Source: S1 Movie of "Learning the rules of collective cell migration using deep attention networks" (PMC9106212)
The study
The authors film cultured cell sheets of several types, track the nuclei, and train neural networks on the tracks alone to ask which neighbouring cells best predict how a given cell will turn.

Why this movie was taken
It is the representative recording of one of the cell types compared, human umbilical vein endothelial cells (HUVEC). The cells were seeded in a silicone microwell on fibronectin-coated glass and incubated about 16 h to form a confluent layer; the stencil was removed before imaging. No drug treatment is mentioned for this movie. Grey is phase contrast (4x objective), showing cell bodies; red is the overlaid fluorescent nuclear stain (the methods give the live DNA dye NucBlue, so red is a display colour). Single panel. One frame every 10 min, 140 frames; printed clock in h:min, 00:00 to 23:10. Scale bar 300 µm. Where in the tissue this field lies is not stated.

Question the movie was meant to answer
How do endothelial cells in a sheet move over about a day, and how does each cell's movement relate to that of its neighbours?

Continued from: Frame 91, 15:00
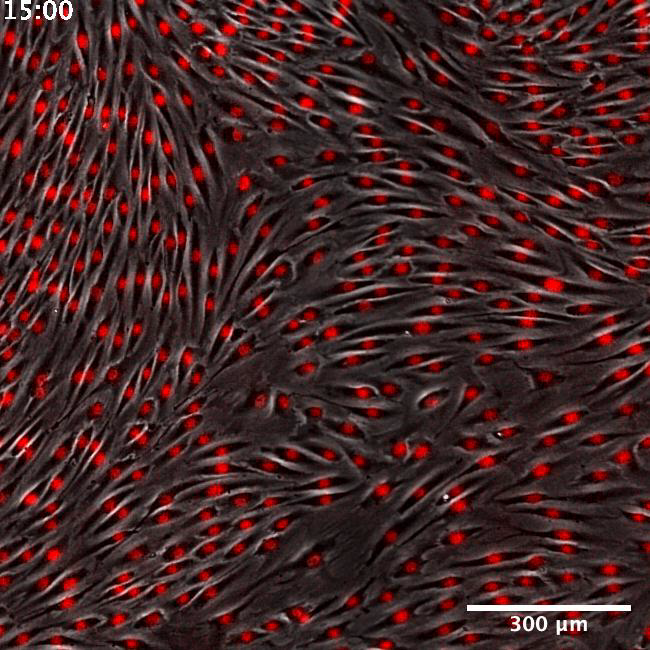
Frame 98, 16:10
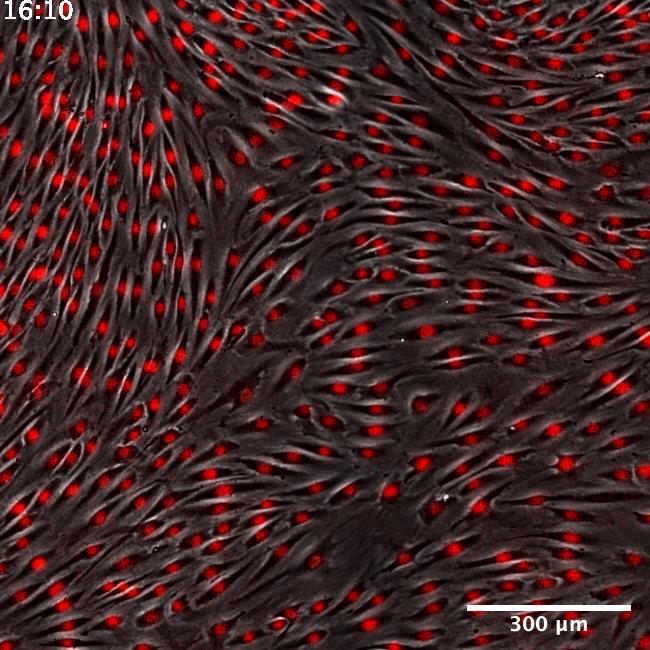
The stream of endothelial cells into the central gap is splaying apart. The leader slows to roughly 25 µm over 70 min, while the cell behind it covers about 50 µm but appears to veer to one side, widening their spacing from about 40 to 60 µm. The bright crescent between them disappears, so that contact probably redirected the follower, although other neighbours may have deflected it.

Behind the stream, two nuclei that lay side by side separate from about 40 to 105 µm, one moving with the inflow and the other away. Flat cytoplasm covers the space between them, so spreading again keeps the sheet closed. The compact, bright-rimmed cell there loosens into a curved shape without dividing, favouring temporary contraction or squeezing. Nearby, a spread cell loses its sharp margin after 15:20, probably as its edge flattens against neighbours.

The lower spread cell barely moves while its apron seems to widen, again suggesting slow cells spread where spindles leave.

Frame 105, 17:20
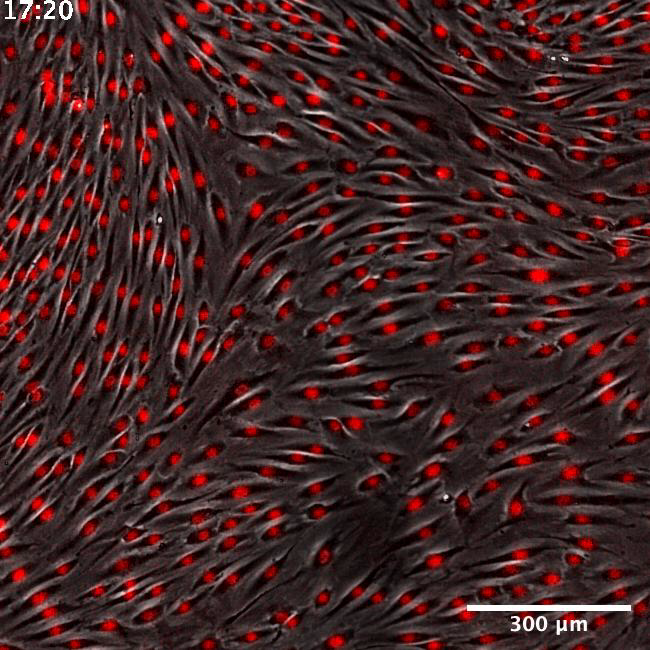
Endothelial cells right of the sparse lower patch are sliding past one another, even where they share an axis. Two nuclei beside the curved cell separate steadily from about 45 to 95 µm, one travelling up the axis and the other down it. The curved cell itself barely moves but loses its hook and straightens by 17:20, probably because its neighbours' departure relieved the crowding.

Below them, three cells instead share a heading away from the patch at unequal speeds, covering roughly 45, 50 and 70 µm. The fastest closes on a long spindle ahead and, from about 16:40, swings its body across that neighbour's axis, probably as contact redirects its protrusion. Another slips out from beside a bright body that stays almost in place, further evidence that the body is a remnant stuck to the sheet or substrate.

The slow lower spread cell now looks narrower and tapered, consistent with reversible spreading, although its nucleus moves only about 20 µm. No division is evident.

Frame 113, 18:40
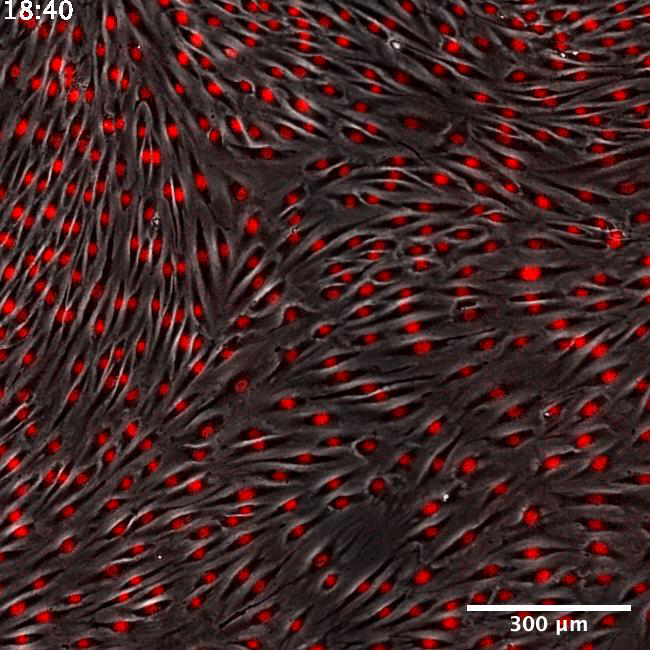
Endothelial cells beside the sparse lower patch are resolving crossed contacts by turning back onto their neighbours' axis. The cell lying crosswise next to the stationary bright body moves only about 20 µm until 18:00, then lies obliquely and covers roughly 40 µm by 18:40. Realignment probably lets it protrude along a less obstructed path. The cell that had swung across the spindle ahead also turns oblique, so that obstruction was temporary too, although it advances only about 30 µm.

Above the patch, two adjacent nuclei, told apart mainly by their brightness and size, appear to slip past each other by 17:50. They end about 95 µm apart after opposite moves of roughly 60–70 µm. The one heading toward the compact cell slows and gains a bright, curved rim, probably because its front is blocked or folded there. Closeness thus again fails to give shared direction.

Under the arc, spindles again taper toward one point, suggesting that the boundary between domains repeatedly favours such fans. No division is evident.

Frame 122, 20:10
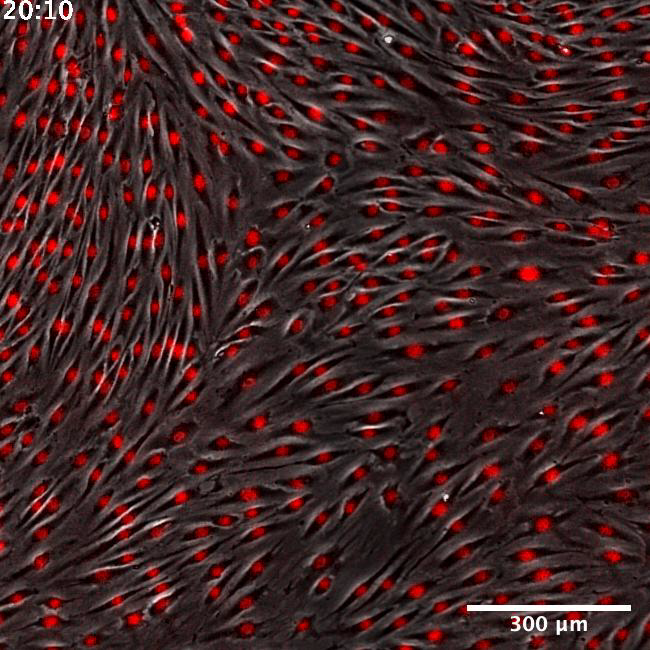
Endothelial cells are filling the flat patch where the left domain, the upper sheet and the arc meet, while some of their neighbours leave it. A cell from the upper side barely advances until about 19:20, then speeds up, carrying its nucleus roughly 50 µm into the patch in all. Probably it had to polarise and free itself from the crowded row of spindles behind it, which loosens over the same period.

On the arc side, two adjacent nuclei swap order: one moves about 40 µm inward and the other about 25 µm outward. The pair below behaves similarly, with roughly 30 µm inward and 40 µm outward. Open, spread space is therefore not a shared attractant; each cell's own polarity seems to set its direction along the common axis.

At the opposite side of the patch, one spindle keeps its nucleus almost in place but shortens into a rounded body just beneath a neighbour's nucleus, behind a bright, curved margin. Its front is probably blocked or folded by that neighbour. Another turns compact and bright-rimmed without dividing by 20:10.

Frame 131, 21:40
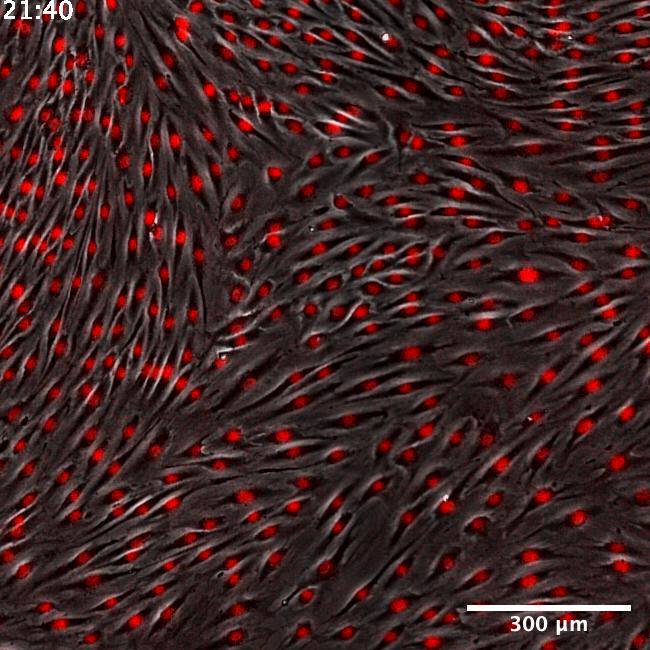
Endothelial cells are now crossing the flat patch at the three-way meeting of domains in succession, while opposing cells jam beside it. The cell that entered from the upper side carries its nucleus about 55 µm further, and another comes in behind it over a similar distance. Both probably use the broad lamella as a low-crowding path, though following one another would look alike.

On the arc side, two nuclei approach from opposite directions, closing from about 70 to 25 µm, most of it by 21:00. They then nearly stop, probably because each cell's front is obstructed by the other. Beyond the arc, another pair crowds into a bright-edged stack.

The compact cell at the patch's arc side rounds up with a bright halo by 21:00, yet loosens by 21:40 without dividing, its single nucleus travelling about 40 µm throughout. A second rounded cell likewise elongates again, tapering toward a new heading. Brief contraction may therefore let cells reset their polarity.

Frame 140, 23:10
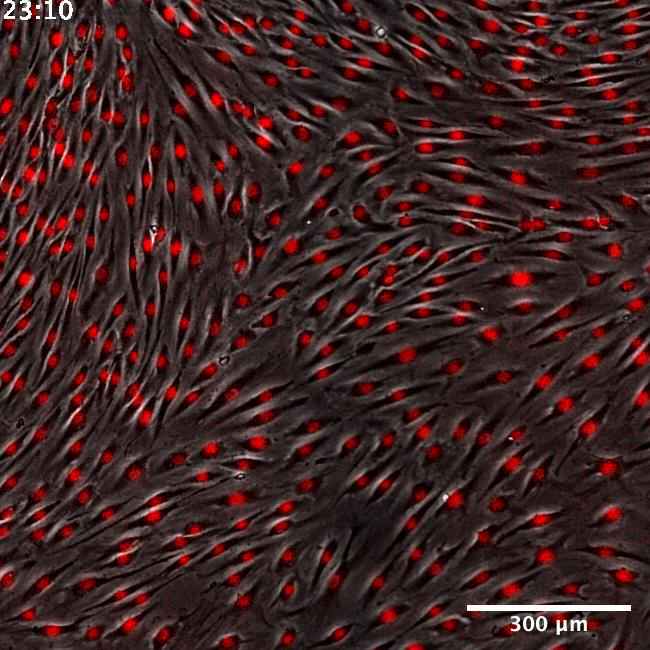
The endothelial sheet is breaking up its jams while its domains persist. At the lower end of the left domain, tightly abreast nuclei stay in a row until about 22:20, then shear apart. One covers roughly 90 µm along the shared axis, while two on the row's flank shift only about 10–25 µm. The leading cells push into a nucleus-poor patch, so they probably broke free of their neighbours once space opened ahead.

In the flat patch at the three-way meeting, the front cell slows to about 35 µm and the two behind it to about 30–40 µm, so the succession is losing pace as it reaches the arc's spindles. The bright-edged stack beyond the arc disperses, and the pair beside the patch also separates, so these obstructions were temporary too.

By the end, the centre that began as a crosswise lens is aligned along one oblique axis, and only the three-way meeting remains as a clear, lasting orientation defect. About 350 nuclei are left of roughly 470, with the sparsest cover in the lower right. No division is evident. Shared orientation sets an axis, but neighbours' speeds and headings match only in part.

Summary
Confluent endothelial cells stay motile by sliding along the axes they share with neighbours. Integrin grip, actomyosin contraction and VE-cadherin coupling are the known machinery, but none is labelled here. At 00:00 local domains surround a lens of crosswise cells, with comet-like and trefoil-like orientation defects around it. Cells then grow longer and more parallel until about 07:40, probably through contact guidance. A nucleus typically covers about 24 µm in 70 min, and one in twenty covers more than 55 µm. Median speed falls from about 22 µm/h near mid-movie to 17 µm/h at the end.

The lens dissolves in two steps. Opposite defects meet and vanish beneath the arc near 07:00 and in the former fan near 13:00. One cell is broad at 00:00, a spindle by 03:00 and the first across the central gap from 09:50, before it stalls near 17:20; spread and spindle are thus states of one cell. Others join unevenly from 11:40 and splay apart by 16:10. Crossed cells jam, then turn or separate (18:40–23:10). At 23:10 the centre is aligned, and only a three-way meeting of domains remains as a clear defect.

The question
The movie answers this in part. Cells keep moving for 23 h mostly along local axes, without the whole field flowing one way; a bright remnant stays fixed, so stage drift is not the cause. Orientation predicts axis better than heading: among moving neighbours 20–40 µm apart, nearly 60% travel roughly parallel but nearly 30% roughly opposite. Shared heading weakens beyond about 150 µm. Position matters too: headings agree more with neighbours ahead or behind than with those beside. A cell's next turn leans weakly toward the headings of cells ahead (correlation about 0.15) or beside (about 0.11), with little or no link to those behind. This is correlation, and it explains only a few percent of turning. Ranking individual neighbours still needs the trained networks.

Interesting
1. Nuclei fall from about 470 to 350, most in the lower right (about 100 to 57). In an inner region, net exits across its borders account for nearly all the loss, while tracks that start and stop inside it nearly balance. Outward spreading after stencil removal is therefore likelier than death. I found no division, but followed nuclei only. Imaging the sheet's edge, with EdU and death markers, would test this.

2. The comet-like defects move and vanish, while the trefoil-like one between the left domain and the arc stays within about 100 µm throughout. In myoblast sheets, mobile comets likewise annihilate with trefoils (PMC10019763). Confidence is high for the loss, moderate for the mechanism; mapping axes in several sheets, with and without myosin inhibition, would test it.

3. The large-nucleus cell leading the arc keeps its heading for nearly nine hours, speeds up to about 80 µm in 70 min, then stalls and drifts back. Persistence may be lost when open axis runs out, or by chance. Confidence is high for the event, low for the cause. Tracking polarity markers such as Golgi position would help.

